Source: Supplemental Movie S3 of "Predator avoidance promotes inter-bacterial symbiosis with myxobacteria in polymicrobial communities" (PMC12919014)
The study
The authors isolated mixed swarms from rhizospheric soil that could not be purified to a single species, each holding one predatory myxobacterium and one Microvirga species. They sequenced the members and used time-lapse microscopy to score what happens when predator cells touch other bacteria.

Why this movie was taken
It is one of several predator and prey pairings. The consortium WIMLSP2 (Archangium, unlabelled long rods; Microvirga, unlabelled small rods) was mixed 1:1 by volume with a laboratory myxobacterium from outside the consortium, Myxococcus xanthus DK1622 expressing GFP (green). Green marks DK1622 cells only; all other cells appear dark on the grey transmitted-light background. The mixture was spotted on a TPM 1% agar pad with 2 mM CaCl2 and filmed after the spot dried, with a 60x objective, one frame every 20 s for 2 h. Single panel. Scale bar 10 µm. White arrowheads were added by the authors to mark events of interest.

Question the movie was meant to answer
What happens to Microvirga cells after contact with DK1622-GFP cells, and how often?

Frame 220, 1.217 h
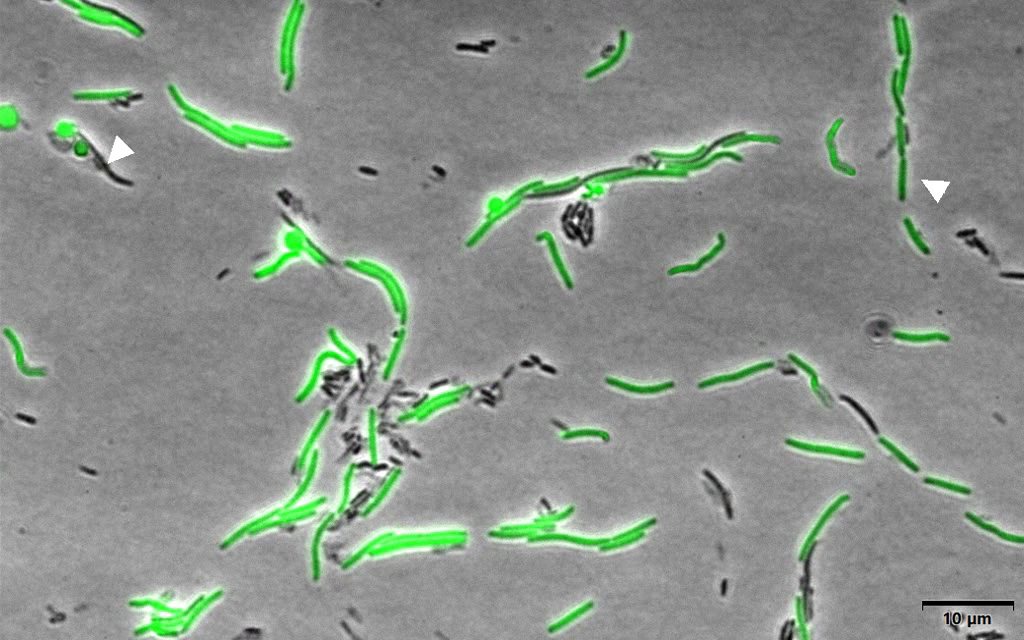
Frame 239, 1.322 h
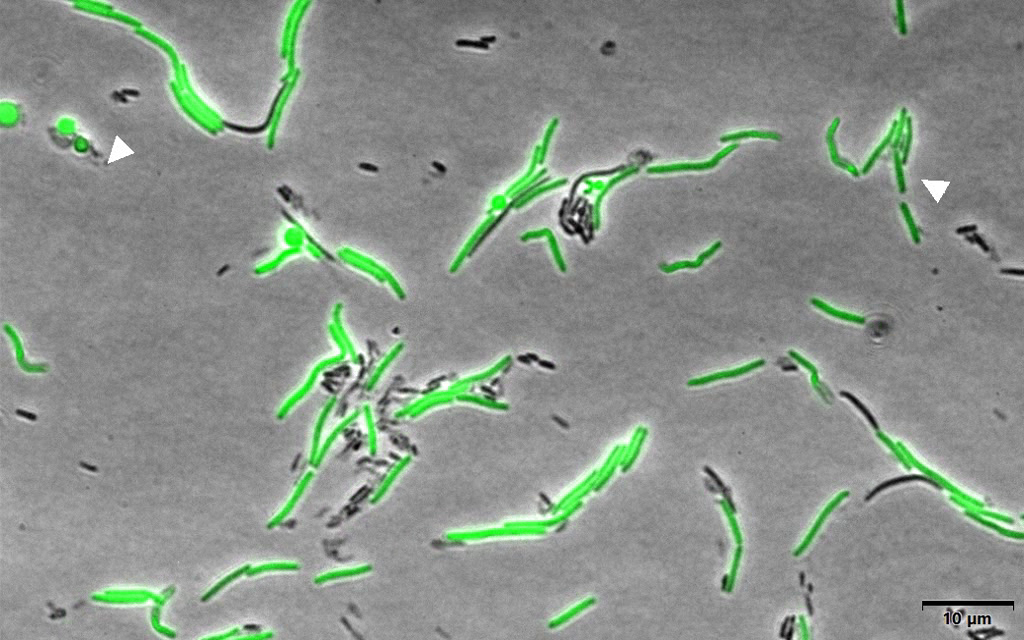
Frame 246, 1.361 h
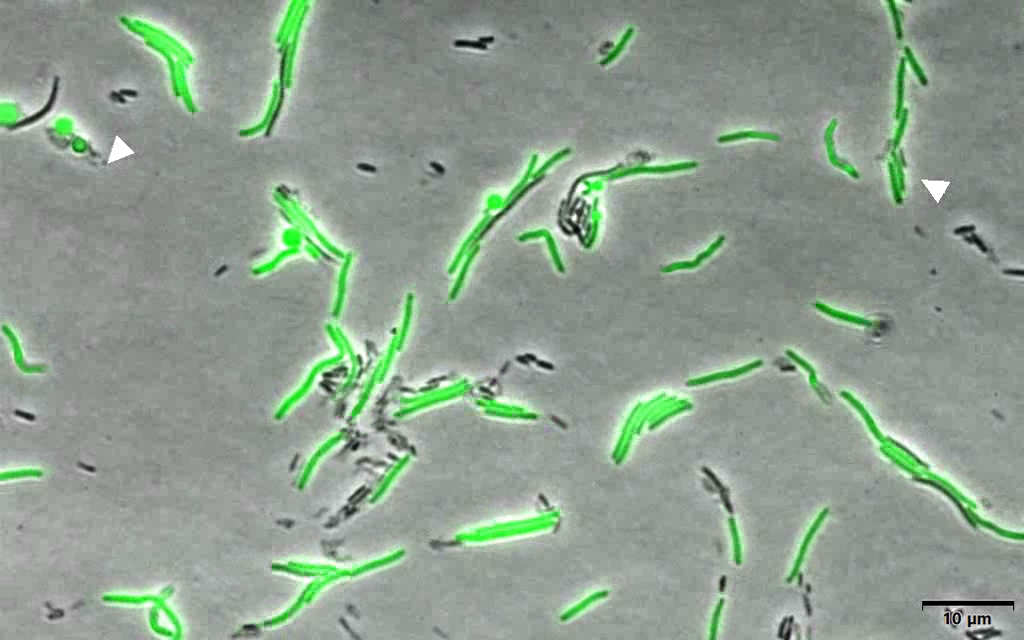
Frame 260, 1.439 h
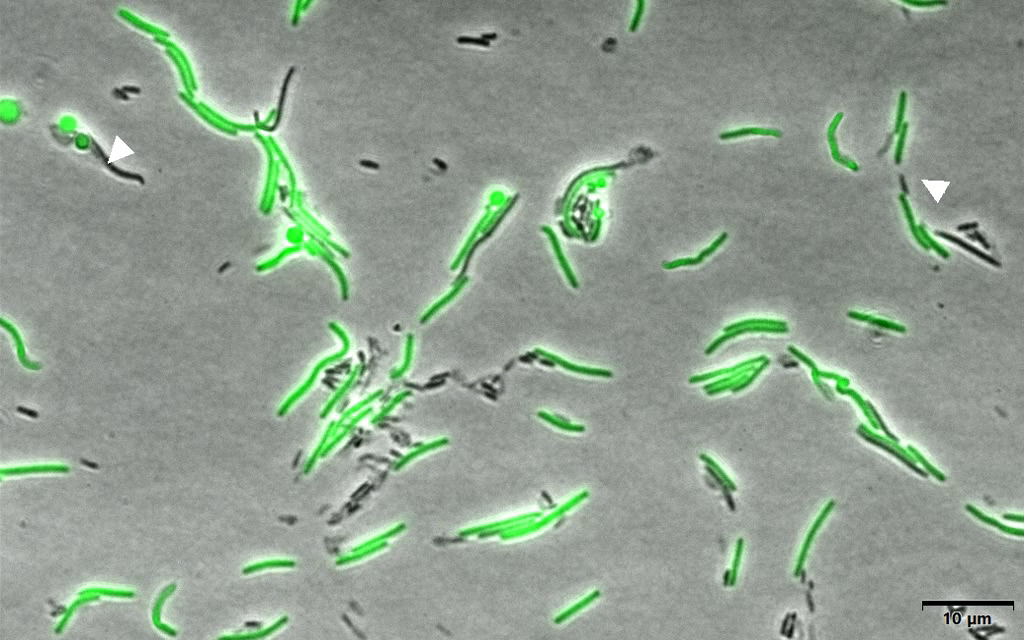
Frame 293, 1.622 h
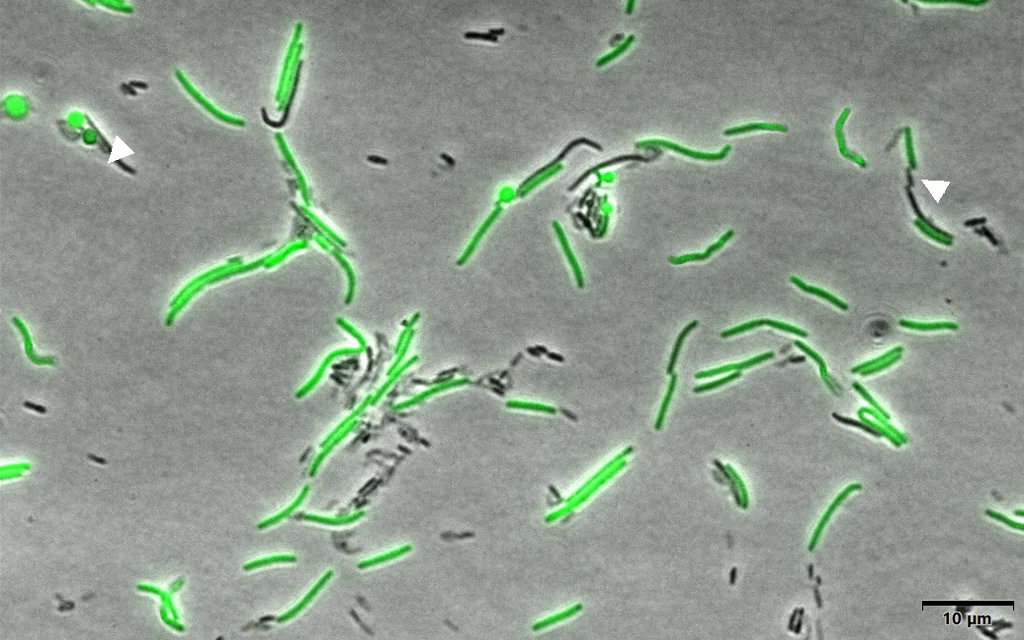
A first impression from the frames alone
DK1622 wall fails locally and within one 20 s frame. Seen: on three DK1622 cells a round GFP-bright bulge appears between consecutive frames (about 1.167-1.172, 1.350-1.356 and 1.639-1.644 h). In the latter two the rest of the cell stays rod-like or persists as a tail. GFP is kept, so the membrane is still sealed. Known: general blockage of wall synthesis or sporulation usually rounds cells more gradually. Inference: a focal cut through peptidoglycan, for example by a delivered hydrolase or local autolysis, rather than whole-cell wall thinning.

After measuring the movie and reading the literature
Predator rods suddenly balloon in a mixed culture
In one movie of two predatory bacteria mixed together, 4 of 8 green Myxococcus cells that became round did so at one spot within a single 20-second frame, which suggests a local break in the cell wall, though the break itself and its cause were not tested.

What could not be tested comes first. The movie has no wall or membrane label, runs at 20 s, and no movie pairs DK1622 with Archangium or Microvirga alone. A wall breach and its author are therefore inferences.

What is seen: in 3 of 3 named events a GFP-bright bulge is absent in one frame and present in the next (frames 211→212, 244→245, 296→297). No stage jump or splice occurs there, and the bulges persist. The cells are not all alike afterwards. In 1 of 3 (frame 297, at a pole) the tail keeps its outline and loses about two thirds of its green in five frames. In 1 of 3 (212) a thin thread is left, but in a raft where rods overlap and green was already falling. In 1 of 3 (245) both rod parts stay green.

The title holds for part of the spheres only. Of 8 new spheres, 4 appear within one frame, 3 form over several frames to minutes, and 1 cannot be judged. Two swollen cells later lose GFP and become ghosts, so sealing is temporary.

A local opening in the wall explains the three named cells best. It need not be a delivered enzyme: M. xanthus can lose its rod shape through its own hydrolase, mostly acting at poles, and can bulge near mid-cell under a wall-synthesis inhibitor.

Who causes it is open. S4, DK1622 with E. coli, has two spheres from the start and one new, gradual one, so Archangium is not required. New spheres are about 16 times more frequent per green area in S3 (8 in 862 versus 1 in 1768 µm²·h), from one movie each. A chance test found dark long rods within 1.1 µm in the preceding 3 min for 4 of 8 new spheres against 8.9% of random DK1622 positions, but two of the four share one site and only 1 of the 3 named events scored. The detector misses rods inside rafts; by eye, rods lay along the raft before 212 and against the end of the slow frame-113 cell. Archangium attack is the leading single cause at about 0.4, with sibling killing and Microvirga close behind.

The source paper scores prey lysis only; Figure 6, both supplements and the passages read say nothing of DK1622 rounding. The nearest work I opened shows DK1622 turning into spheres in T6SS fights with another M. xanthus strain. What remains new is one movie with a different genus and onset within 20 s in 4 of 8 spheres.

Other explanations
DK1622 self or sibling killing, starvation, autolysis: about 0.35. For: S4 has 3 spheres without Archangium; siblings touch most bulging cells; T6SS rounds M. xanthus siblings; the cell's own hydrolase DacB can collapse rods, acting mostly at poles. Against: new spheres are about 16-fold rarer per green area in S4; DacB collapse in that paper was scored after hours.
Microvirga or a diffusible consortium product: about 0.2. For: the 245 bulge lies beside Microvirga with no dark long rod found nearby beforehand, and S4 lacks both partners. Against: no Microvirga is evident at the 297 pole.
Whole-cell wall thinning: about 0.15 for the three fast cells, more likely for the slow ones. A cell-wall synthesis inhibitor can also give local mid-cell bulges in M. xanthus (mecillinam), so a local bulge does not by itself prove a delivered cut.
Sporulation: below 0.05, too fast and some spheres lyse.
Overlap, focus or splice: below 0.03.
Caveat: S4 has a dark long rod at its start, so dark does not prove Archangium.

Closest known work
Nearest: PMC13310138 (opened at passages). M. xanthus A06 mixed with DK1622: T6SS-dependent antagonism, shape changes by 2 h, DK1622 compacted to spheres or gone by 18-24 h. Same: DK1622 turns into spheres among foreign myxobacteria, and lyses. Left as new: a consortium from another genus, and 20 s onset with a local bulge.
PMC5801462 (opened at passages): ΔtsxEI siblings round up through T6SS; effector has a LysM domain. Differs: siblings, images at 20 h.
PMC8460266 (opened at passages): Myxococcus contact makes holes in labelled E. coli wall at the contact site; prey GFP vanishes at once. Differs: prey plasmolyses, Myxococcus is the attacker.
PMC10475089 (opened at passages): moenomycin makes 72.7% of M. xanthus cells spherical in 2 h through DacB, especially at poles; mecillinam gives bulges near cell centres. Differs: drugs, no 20 s kinetics.
PMC5562445, PMC10433427 (abstracts only): SitA toxins; review of kin discrimination and predation.

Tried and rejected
Failed script; a control run with no output, probably a time-out; the diameter script stopped before the last cell. The sphere detector finds the visible spheres but also rafts and bent rods, so hits were checked by eye; an S4 track at (366,718) is a folded rod. GFP conservation was unusable (saturation, rafts). The dark-rod baseline does find visible dark rods, for example near (976,499) at frame 285 and (568,191) at frame 90, but also flags other objects and misses rods in rafts; it follows positions, not cells. My earlier wording that contact was about equally likely as not to cause the events was lowered after it, because only 1 of 3 named events scored.

